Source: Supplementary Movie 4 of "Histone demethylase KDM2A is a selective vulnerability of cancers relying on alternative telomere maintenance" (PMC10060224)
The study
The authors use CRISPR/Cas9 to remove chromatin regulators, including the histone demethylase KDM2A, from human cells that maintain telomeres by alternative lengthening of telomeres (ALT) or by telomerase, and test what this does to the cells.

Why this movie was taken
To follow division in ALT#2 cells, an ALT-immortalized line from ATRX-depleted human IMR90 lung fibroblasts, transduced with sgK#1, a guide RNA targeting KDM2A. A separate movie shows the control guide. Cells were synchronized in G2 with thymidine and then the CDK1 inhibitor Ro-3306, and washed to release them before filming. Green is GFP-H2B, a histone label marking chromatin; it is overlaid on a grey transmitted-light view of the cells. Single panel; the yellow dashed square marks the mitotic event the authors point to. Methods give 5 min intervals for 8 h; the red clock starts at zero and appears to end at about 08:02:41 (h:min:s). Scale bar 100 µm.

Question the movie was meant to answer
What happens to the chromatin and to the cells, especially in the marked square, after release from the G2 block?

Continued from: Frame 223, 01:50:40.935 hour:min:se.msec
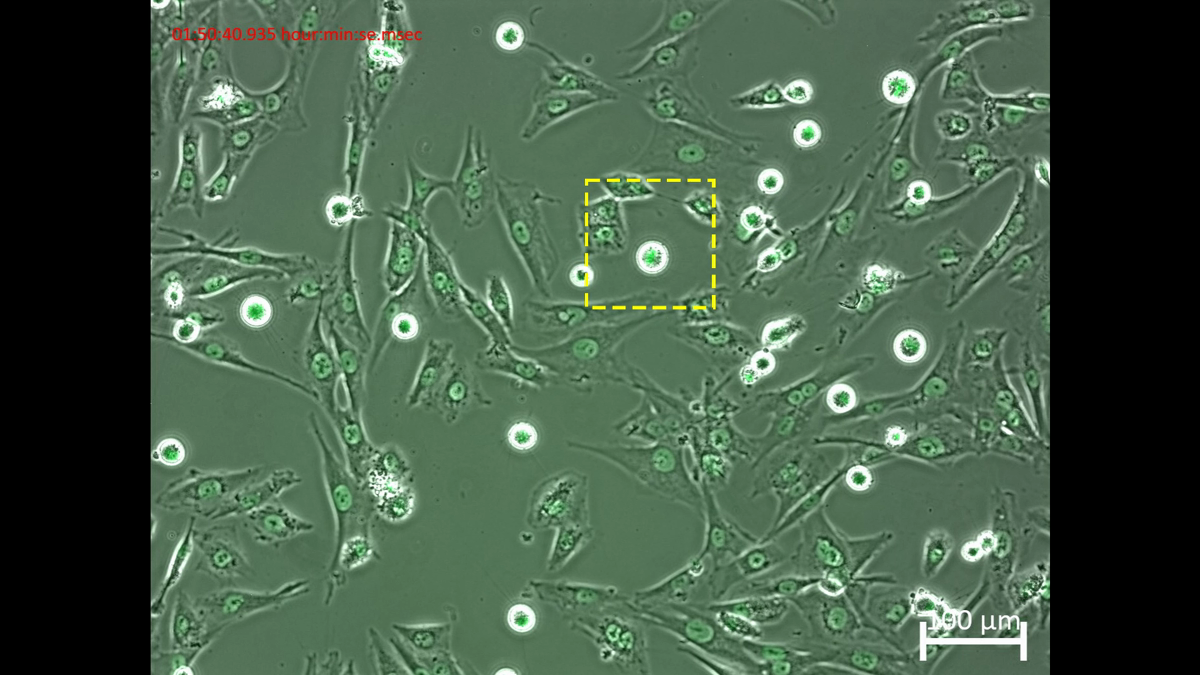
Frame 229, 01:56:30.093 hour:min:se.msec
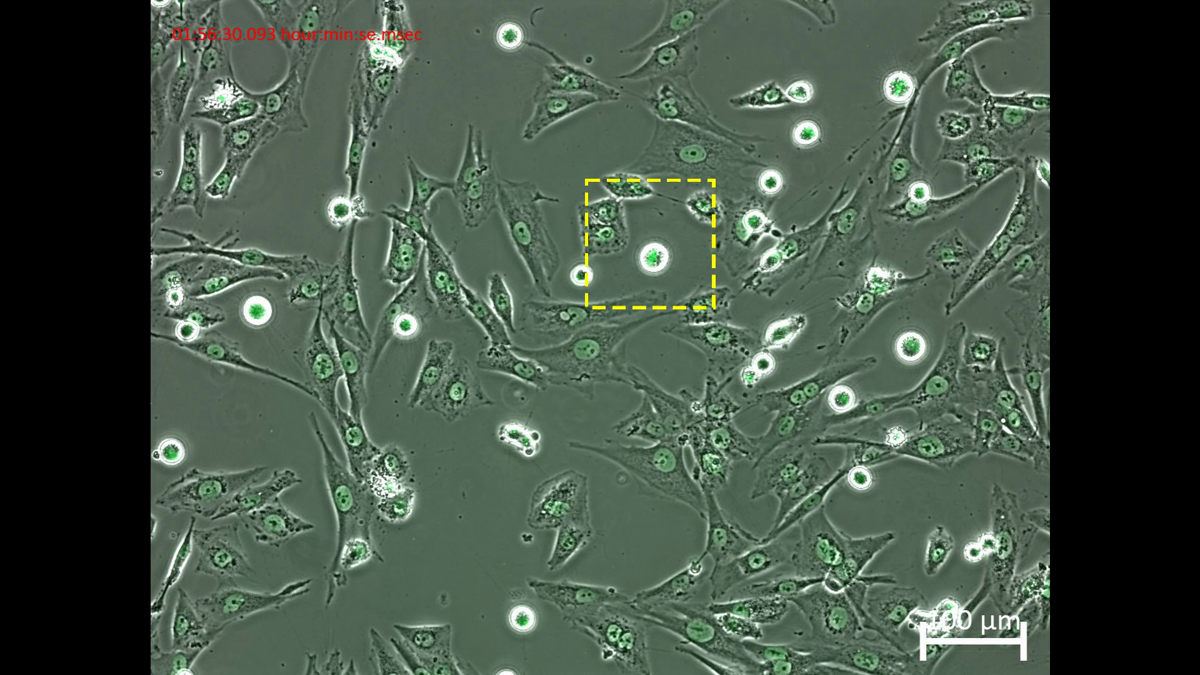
Chromosomes separate in another long-rounded cell. The isolated sphere in the cell-free gap below and left of the marked square holds one H2B mass at 1:50. By the next clock reading, under six minutes later, it is elongated with two H2B masses, and dark, round blebs cluster at its ends. This is probably anaphase: in other cells spindle elongation and cortical contraction push out such blebs as sisters part. No complete furrow is visible yet, so whether cytokinesis will succeed is open.

The marked cell remains spherical with its H2B in a tight bar about twice as long as wide and no separation. Focus moves toward the substrate at this reading, but the bar was already visible before, so a metaphase plate held short of anaphase is the best reading.

The blebbed body right of centre stays small and jagged around condensed H2B without respreading, supporting death. The debris-laden cell below the square keeps an elongated shape around a single H2B mass, with neither cleavage nor paired sets.

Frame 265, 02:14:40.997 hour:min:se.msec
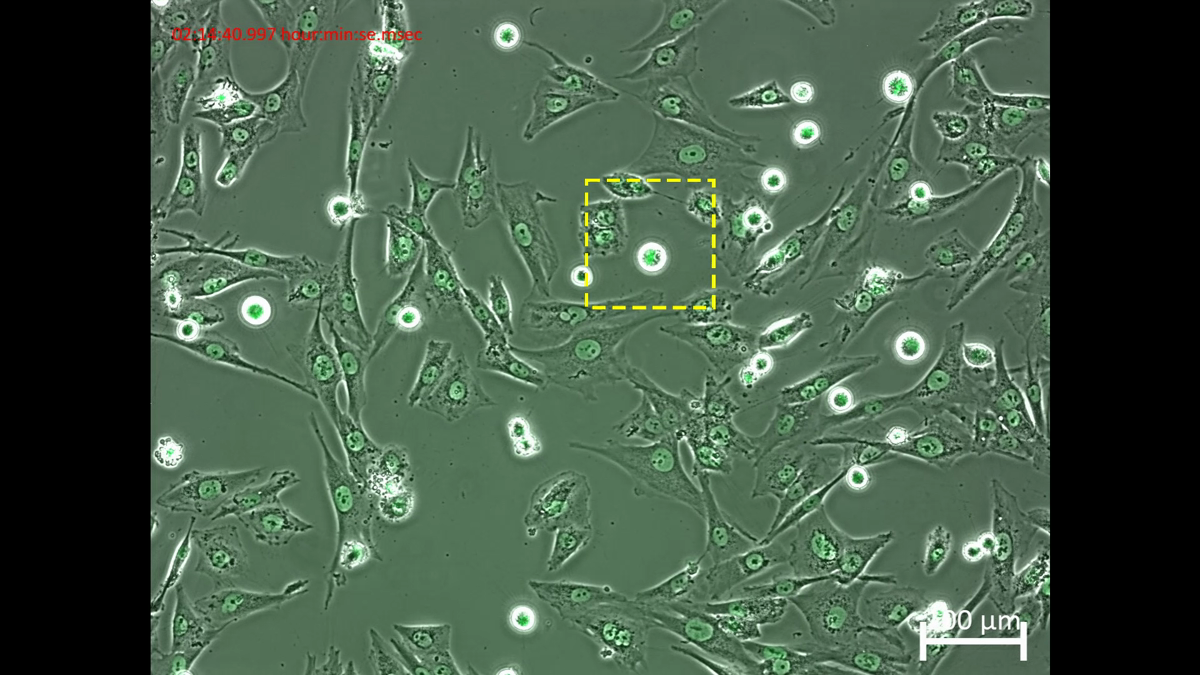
Rounded cells now take clearly different exits while the marked cell holds its metaphase plate. The cell in the gap blebs violently around two H2B masses and settles by about 2:14 into two lobes with one mass each, so a furrow has formed between separated chromosome sets. By contrast, a sphere near the left edge, carrying just one small bleb at 1:56, breaks into a rosette of blebs by about 2:02, and its single H2B mass shrinks without pairing. Caspase-driven actomyosin contraction is a likely cause there, though no death marker is shown. Blebbing alone therefore cannot distinguish dividing from dying cells; H2B does.

The marked cell has now been spherical for about two hours, and its H2B remains a narrow bar. Alignment without anaphase suggests persistent checkpoint signalling from a few faulty attachments, or another block to separation. The rounded cell just right of the square carries a dark bleb but stays round.

Entry continues: a flat cell toward the right margin contracts into a refractile lemon shape by about 2:05-2:11. The debris-laden cell below the square flattens around one widening H2B mass, favouring exit without division. The lower-right pair keeps two chromatin masses but has not respread.

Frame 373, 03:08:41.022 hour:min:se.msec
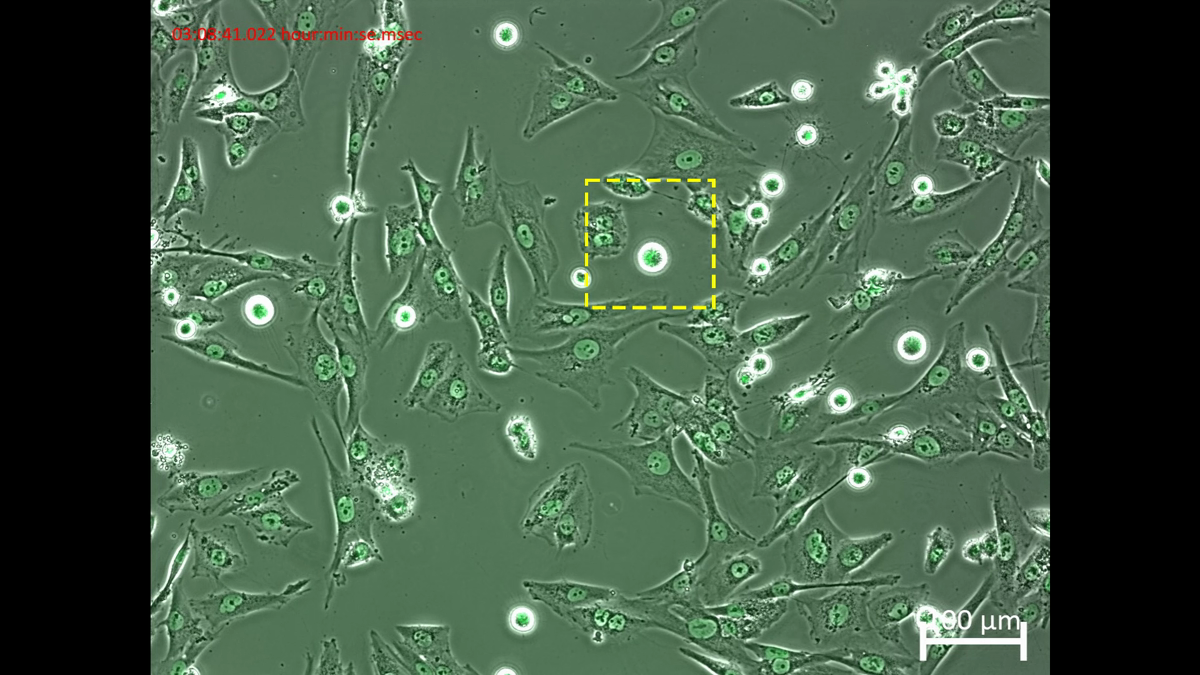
One of the earliest cells to round up ends its delay in a multipolar division. The large upper-right cell is smooth at 2:50; by 2:59 its speckled H2B breaks apart, and by 3:08 it has about four lobes, each carrying its own H2B mass. More than two spindle poles probably pulled the chromosomes several ways, as human cells held in mitosis can do (PMC3149067).

The marked cell meanwhile loses its alignment. Its H2B bar persists until about 2:45, then broadens and is nearly round by about 3:05, with no separated sets. The plate may have turned face-on. Alternatively, spindle pulling during long metaphase delay may have scattered chromatids as cohesion gave way, which occurs in human cells under several kinds of block (PMC3149067).

A small sphere below and left of the four-lobed cell shrinks and becomes spiky from about 2:53, suggesting death. A spread, apparently binucleate cell right of centre contracts into a jagged body by 2:32 without a sphere, so not every death follows arrest. The debris-laden cell below the square has respread around one enlarged nucleus, fitting slippage. In the gap, the two lobes start drawing together by 3:02-3:08. The lemon-shaped cell becomes a sphere by about 2:41.

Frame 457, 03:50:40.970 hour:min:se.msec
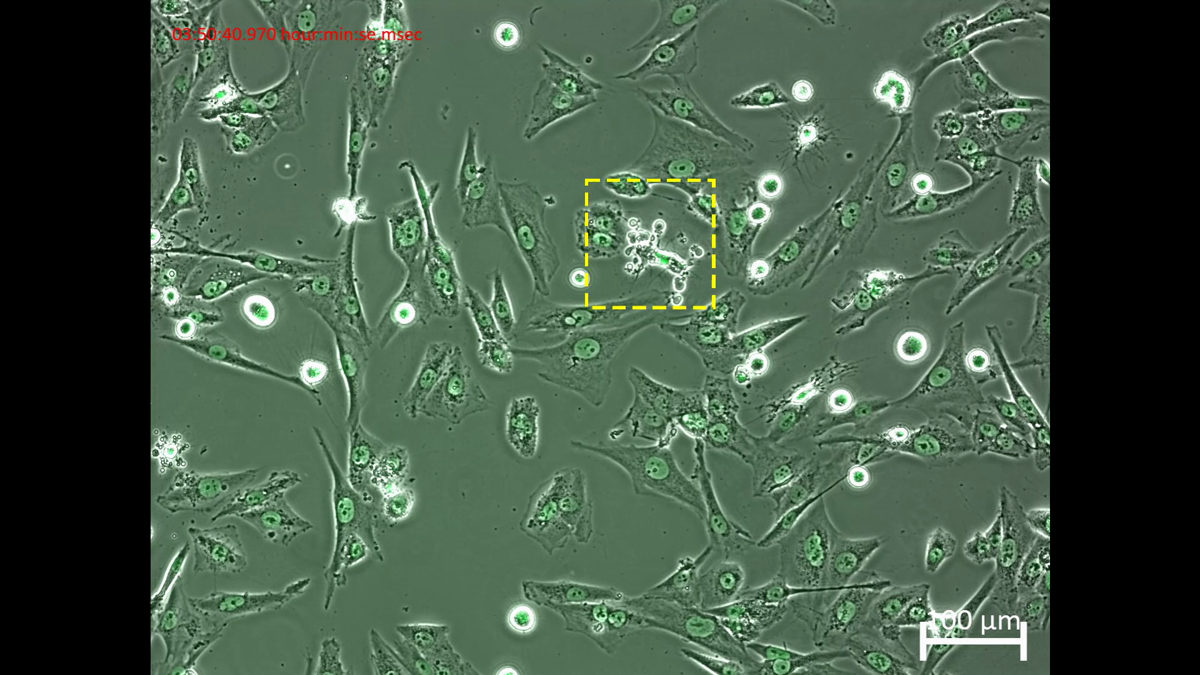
The marked cell's prolonged mitotic arrest ends in apparent death. It is smooth at 3:17, raises small bulges at 3:20 and is a rosette of blebs by 3:23-3:26, about three hours ten minutes after rounding. The blebs then spread outward as the body collapses around one irregular H2B mass, with no paired sets or furrow. This differs from the blebbing cells that separate two masses, so death signalling, probably caspase-driven contraction, is the better reading, though no death marker or telomere defect is shown.

Separation does not ensure division. The cell in the gap loses its blebs and flattens by about 3:20 with both H2B masses in one outline, so its furrow has probably regressed. The large upper-right cell likewise begins to draw its four chromatin-bearing lobes together from about 3:32. Other human cells can fuse such lobes again before cytokinesis finishes (PMC4891019).

The lower-right pair has respread by about 3:20 with two small nuclei close together, and a cell beneath the scale bar also flattens around H2B, supporting survival there. A spread cell left of centre retracts by about 3:36 and becomes a round body, so entry continues. KDM2A's role still depends on the control.

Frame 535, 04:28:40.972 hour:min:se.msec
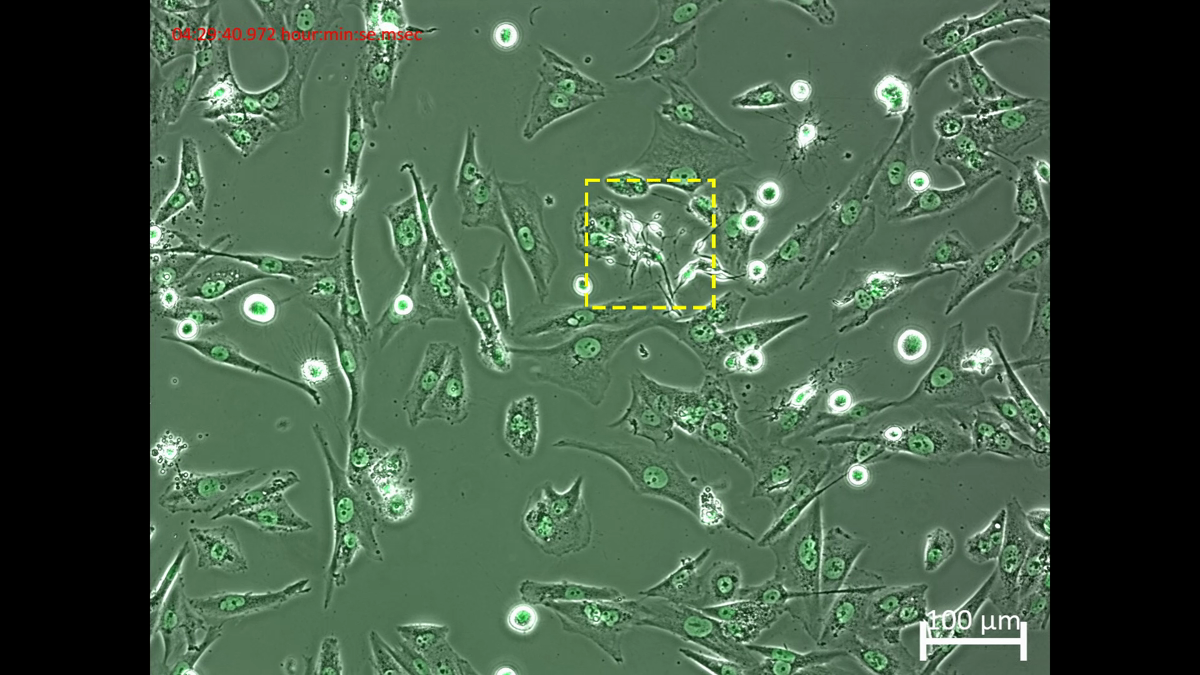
A rounded cell toward the right margin now separates its chromosomes, while the marked cell is dismantled. The smaller sphere's single H2B mass becomes two between 4:14 and 4:20, and it cleaves into two bodies by 4:23 amid large blebs, so this is anaphase with an unstable cortex. Whether the bodies will stay apart is open.

The marked cell's rosette draws out between about 3:56 and 4:08 into small, pointed fragments joined by thin strands. Its H2B splits into a dim central remnant and a brighter piece pulled toward the lower right; these are unequal and ragged, so this is probably fragmentation, not chromatid segregation. The fragments cling to the substrate, so residual adhesions and cytoskeleton probably still work in places.

The large upper-right cell has merged its four lobes into one body by about 4:14, with H2B in an irregular arc, which indicates failed multipolar cytokinesis. The top-centre sphere gathers its H2B into a narrow bar by about 3:50-4:05, a metaphase plate without anaphase.

A spread, slender cell below centre shrinks directly into a blebbed body by about 4:14, a second death with no sphere seen. Several other spheres persist without dividing.

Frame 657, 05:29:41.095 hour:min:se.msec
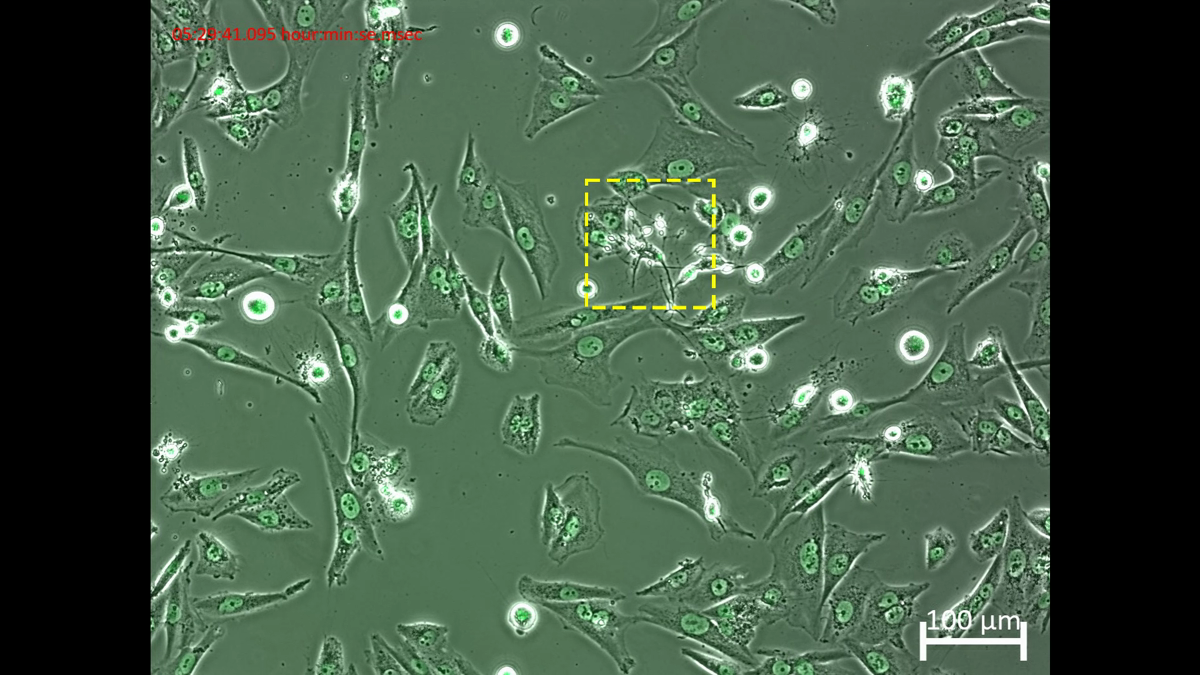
Loss from the rounded state continues alongside failed division. The tethered sphere at the lower right roughens by about 4:58 and collapses into a spiky, refractile body by 5:29 around one small H2B mass, so apoptosis after mitotic arrest is likely. Its spikes are probably retraction fibres left attached as the body shrinks. The marked cell's remnants stay as beaded strands and fragments for the whole hour without regrowing, which strengthens the death reading over abortive exit.

By contrast, the two bodies of the cell toward the right margin come back together: they are touching by about 4:50 and form one flatter body by about 5:14, still with two H2B masses. Chromosomes parted there but cytokinesis failed, probably because the furrow regressed before abscission. The cell in the gap spreads further with its lobed chromatin in one outline, supporting survival of the same outcome.

The top-centre sphere keeps its narrow H2B plate for the whole hour without anaphase, so chromosome alignment alone does not release these cells. Other large spheres keep ragged, undivided H2B, while a spread cell near the upper left edge retracts into a near-sphere by 5:29, suggesting late entry.

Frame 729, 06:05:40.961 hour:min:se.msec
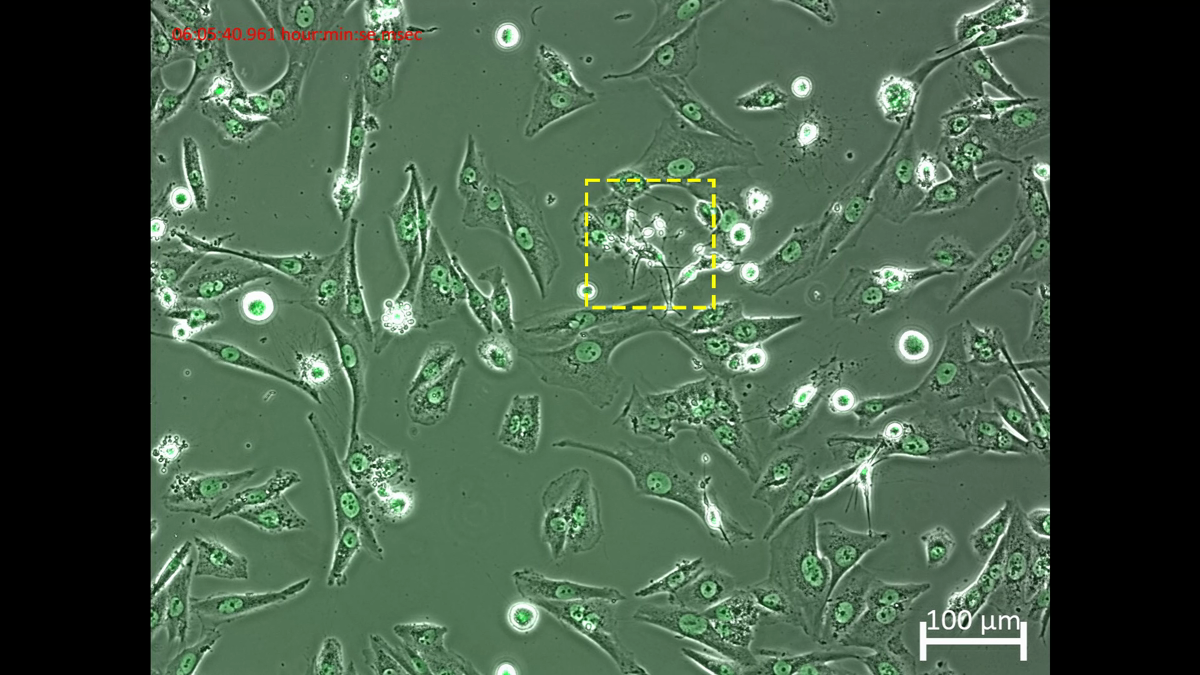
Cells leaving prolonged rounding continue to split between apparent death and survival after failed division. A sphere left of centre is smooth at 5:47 but a rosette of blebs by 5:53, and the one just outside the square's upper right corner breaks up between 5:59 and 6:05. Both keep one shrinking H2B mass and no furrow, so these abrupt switches probably reflect caspase-driven contraction after arrest. A smaller rounded cell toward the right margin also becomes ragged from about 5:50. The spiky lower-right body draws out into long, pointed strands by about 5:47, much as the marked cell did, supporting death; the marked remnants themselves barely change.

The cell toward the right margin that cleaved and rejoined flattens further around its H2B bodies, now interphase-like, so it has probably become binucleate. The large upper-right cell, which also rejoined its lobes, starts losing its halo around scattered H2B bodies, consistent with return to interphase as one multinucleate cell.

Late entry continues as the retracting cell near the upper left edge becomes a sphere. The top-centre sphere still holds a metaphase plate, and several large spheres hold undivided chromatin.

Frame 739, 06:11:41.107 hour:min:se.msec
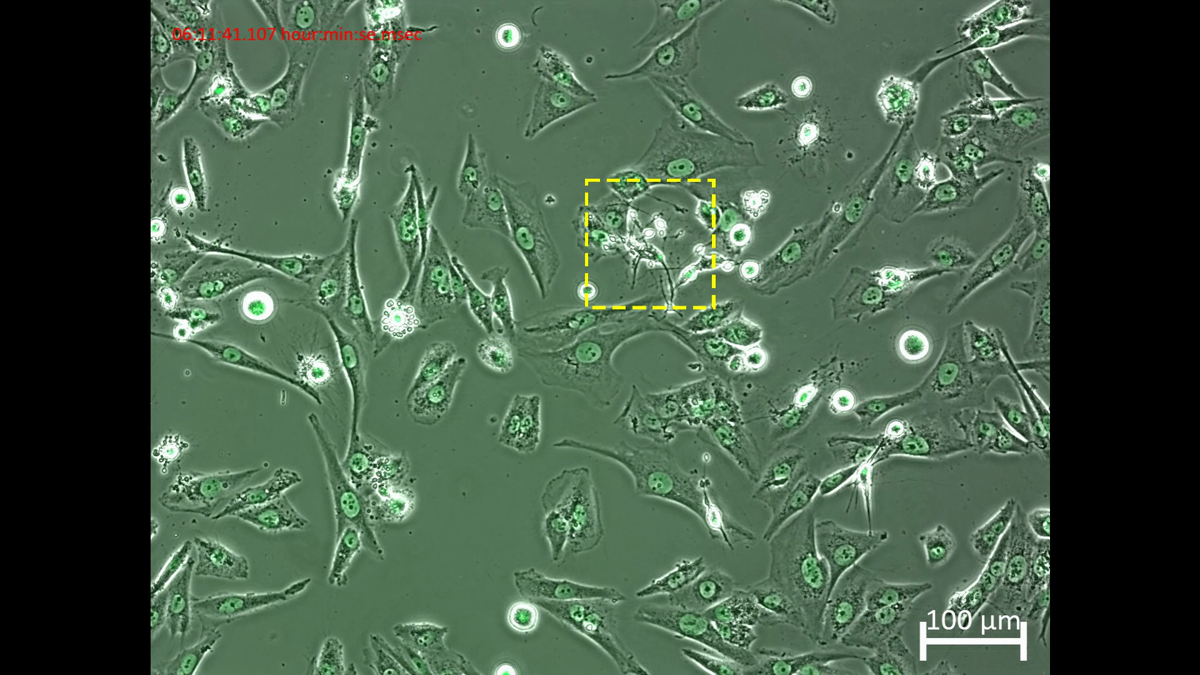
A spread fibroblast just below and right of the square abruptly lets go of the substrate. It still has a long, pointed process at 6:08, but by 6:11 has pulled it in completely and become a compact, bright-edged body. So fast a recoil suggests that adhesions at the tip failed under actomyosin tension built up along the process. This appears to be the debris-laden cell that flattened about four hours ago without separating its chromosomes, and its H2B keeps a broad, interphase outline. Tail release, as in migrating fibroblasts, is therefore likelier than new mitotic entry; the start of dying would look similar this early. Its recoil suggests that a cell which left mitosis undivided still has working adhesions and contractility.

The cell just outside the square's upper right corner continues to break down: its blebs become larger and more distinct, and little H2B is visible among them, which strengthens the death reading. The blebbed cell left of centre keeps its rosette without respreading. The marked cell's remnants barely change, and the large sphere right of centre still holds one ragged, undivided H2B mass, fitting continued arrest.

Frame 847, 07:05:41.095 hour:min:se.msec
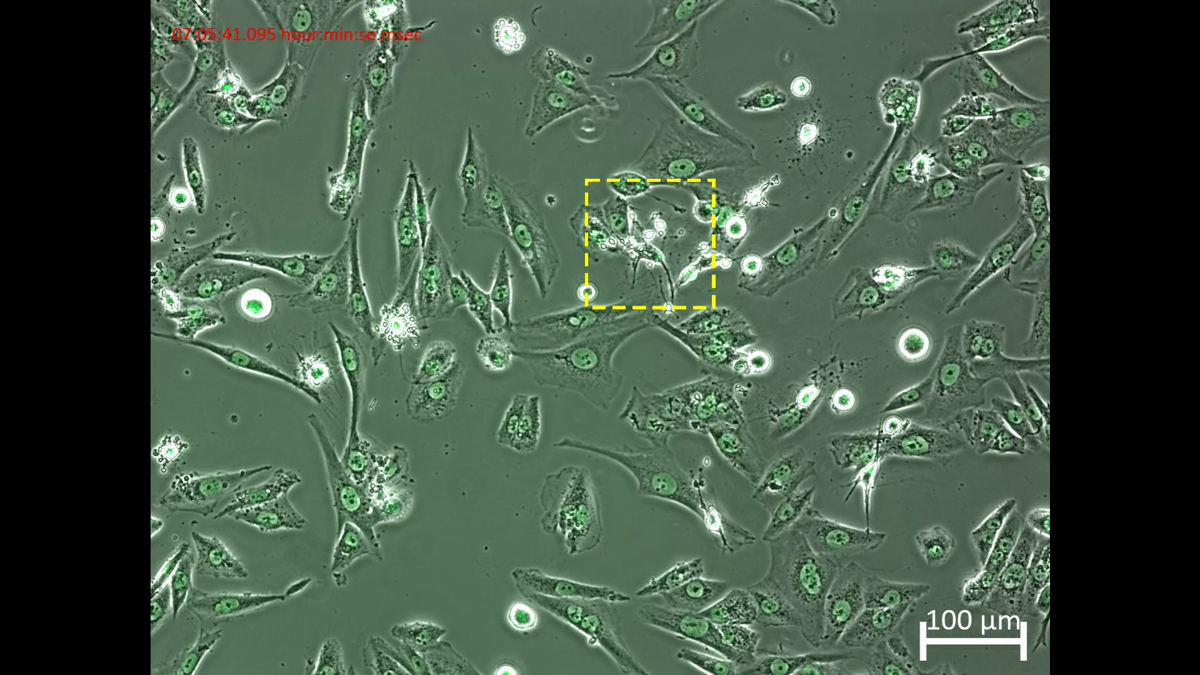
A cell that had aligned its chromosomes now dies without separating them. The sphere at the top centre, round since about 1:10, kept a narrow H2B plate for roughly three hours and is still smooth at 6:50; by 6:53 it is a rosette of blebs and the plate has collapsed into a small, ragged mass. With no furrow or paired masses, apoptosis during metaphase arrest is likely. Alignment was therefore not what it lacked; persistent checkpoint signalling, or chromatids that cannot part, would fit, but the movie cannot tell these apart.

The cell outside the square's upper right corner shows what can follow: its compact rosette persists to about 6:38, then draws out into a spiky, refractile strand from about 6:47. This repeats the marked cell's sequence, probably because retraction fibres or residual adhesions pull on a failing body.

The large upper-right cell settles gradually, losing its halo and keeping many H2B bodies within one outline, as expected after its four chromatin-bearing lobes rejoined. The cell in the gap stays flat with its lobed chromatin in one outline.

The large spheres right of centre, at the left and at the bottom still hold undivided H2B, consistent with continuing arrest.

